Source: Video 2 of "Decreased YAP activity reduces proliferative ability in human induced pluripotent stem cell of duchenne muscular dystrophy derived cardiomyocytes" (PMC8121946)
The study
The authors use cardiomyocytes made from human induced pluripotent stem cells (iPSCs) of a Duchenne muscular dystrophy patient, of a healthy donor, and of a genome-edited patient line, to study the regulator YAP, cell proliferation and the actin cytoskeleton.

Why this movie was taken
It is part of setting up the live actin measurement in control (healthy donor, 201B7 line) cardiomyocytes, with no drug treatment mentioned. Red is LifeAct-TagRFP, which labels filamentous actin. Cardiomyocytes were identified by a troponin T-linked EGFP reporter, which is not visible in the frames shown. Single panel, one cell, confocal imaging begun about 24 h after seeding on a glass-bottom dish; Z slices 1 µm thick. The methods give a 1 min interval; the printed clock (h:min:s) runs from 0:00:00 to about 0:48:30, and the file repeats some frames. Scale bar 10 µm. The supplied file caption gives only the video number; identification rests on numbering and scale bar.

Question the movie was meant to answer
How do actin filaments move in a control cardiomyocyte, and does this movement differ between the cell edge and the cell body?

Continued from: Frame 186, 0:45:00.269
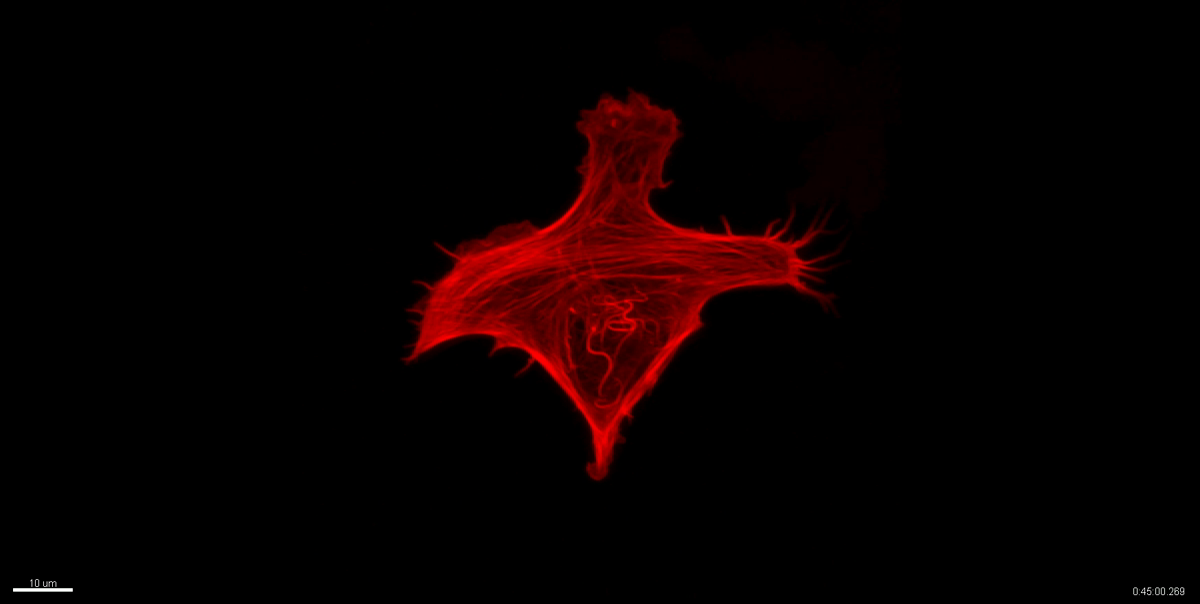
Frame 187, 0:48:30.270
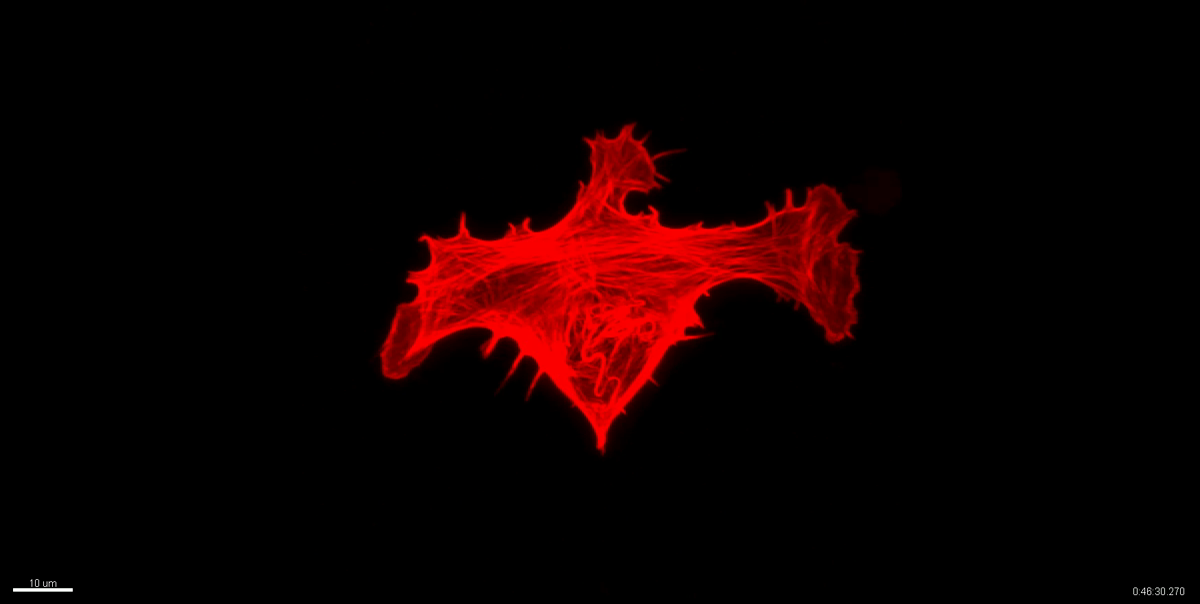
The cardiomyocyte did not make this change. By the printed clock, 90 s after the last view (0:46:30), all the arms, the tip, every spike and the LifeAct brightness return together to the state at 0:00. A living cell would not regrow the same fans and recover its bleached signal at once, so this is the first frame repeated, and no new behaviour can be read from it.

Taken as the starting state, it shows the net result at 45:00. The cell had withdrawn its right arm by about 10 µm and its left by about 6 µm, while extending the upper arm by about 5 µm and the tip by about 4 µm. The losses outweigh the gains: the cell covers roughly a tenth less glass, so it probably contracted overall while shifting protrusion between arms. Several concave-margin spikes were also lost.

The long bundles and main S-shaped loop stay recognisable, though the mesh around the loops thinned. The body is thus slower than the edge, in filament movement as well as in outline.

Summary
This healthy-donor cardiomyocyte keeps a slow frame of actin bundles, probably load-bearing, while continually remodelling its arm ends. LifeAct marks long bundles across the body and along the concave margins. Myosin probably tenses them between adhesions, though neither was labelled. By 12:00 the upper arm had spread a thin sheet, probably Arp2/3-driven, and the tapered tip had extended a fan and a transient thread. The right arm's fan compacted, formed a bright cap by about 15:00–18:00, then lost it by 24:00 while its edge withdrew past anchored spikes. The upper sheet advanced and flared again by 27:00, then ruffled to 45:00 with little further gain, its actin moving inward behind a nearly level edge. A weak sheet appeared along the left arm by 40:30. By 45:00 the right arm had withdrawn about 10 µm and the left about 6 µm; the upper arm had gained about 5 µm and the tip about 4 µm, and the cell covered roughly a tenth less glass. The main loops and long bundles stayed recognisable. The final view, whose printed clock reads 46:30, is the first frame repeated.

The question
For this cell the movie answers yes: filaments move faster at the edge than in the body. LifeAct features in the upper sheet travel inward at about 0.1–0.15 µm/min from 7:30 to 36:00, slowing to about 0.07–0.08 µm/min by 45:00, while the arm's base is still. Bands in the tip's fan move inward at about 0.2 µm/min, slowing to about 0.1. The side arms' ends move inward at about 0.1–0.3 µm/min, but this includes withdrawal of the edge itself. The body bundles and loops show net drift of about 0.03 µm/min or less. In other iPSC cardiomyocytes, edge stress fibres also flow inward, more slowly than the roughly 0.2 µm/min arcs of U2OS cells (PMC6307863). With 90 s between printed times, faster flow in a narrow rim would be missed, and sliding along a uniform bundle, or subunit exchange, cannot be seen. One cell cannot establish what is typical of control cardiomyocytes.

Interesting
The S-shaped loop persists for 45 minutes, becoming more distinct as the surrounding mesh thins. It could be a slack, stabilised bundle, a detached myofibril precursor or a LifeAct-induced structure; high LifeAct levels thicken fibres in other cells (PMC6397297) and disrupt actin organisation in zebrafish cardiomyocytes (PMC8576398). Persistence is clear; identity is uncertain. Staining for α-actinin and myosin, photobleaching recovery, and phalloidin in cells without LifeAct would distinguish these.

Two arms lose reach while the upper arm and tip gain it, with a net loss of spread area. The cell may be sharing limited actin, membrane or tension, or the arms may act independently. The displacements are clear, but coupling is a guess. Releasing one arm by laser, or activating Rac locally, while tracking the others would test it.

The right arm leaves radiating spikes whose tips stay within about 1–2 µm of its outline at 12:00 while the edge withdraws several micrometres. They are probably retraction fibres on residual adhesions (fairly confident), which could guide re-spreading. Retraction fibres in other cells are anchored by integrins such as αVβ5 without the usual focal-adhesion proteins (PMC10920918), so imaging integrin with a membrane marker would test anchorage better than paxillin; cutting them would test whether they resist withdrawal.

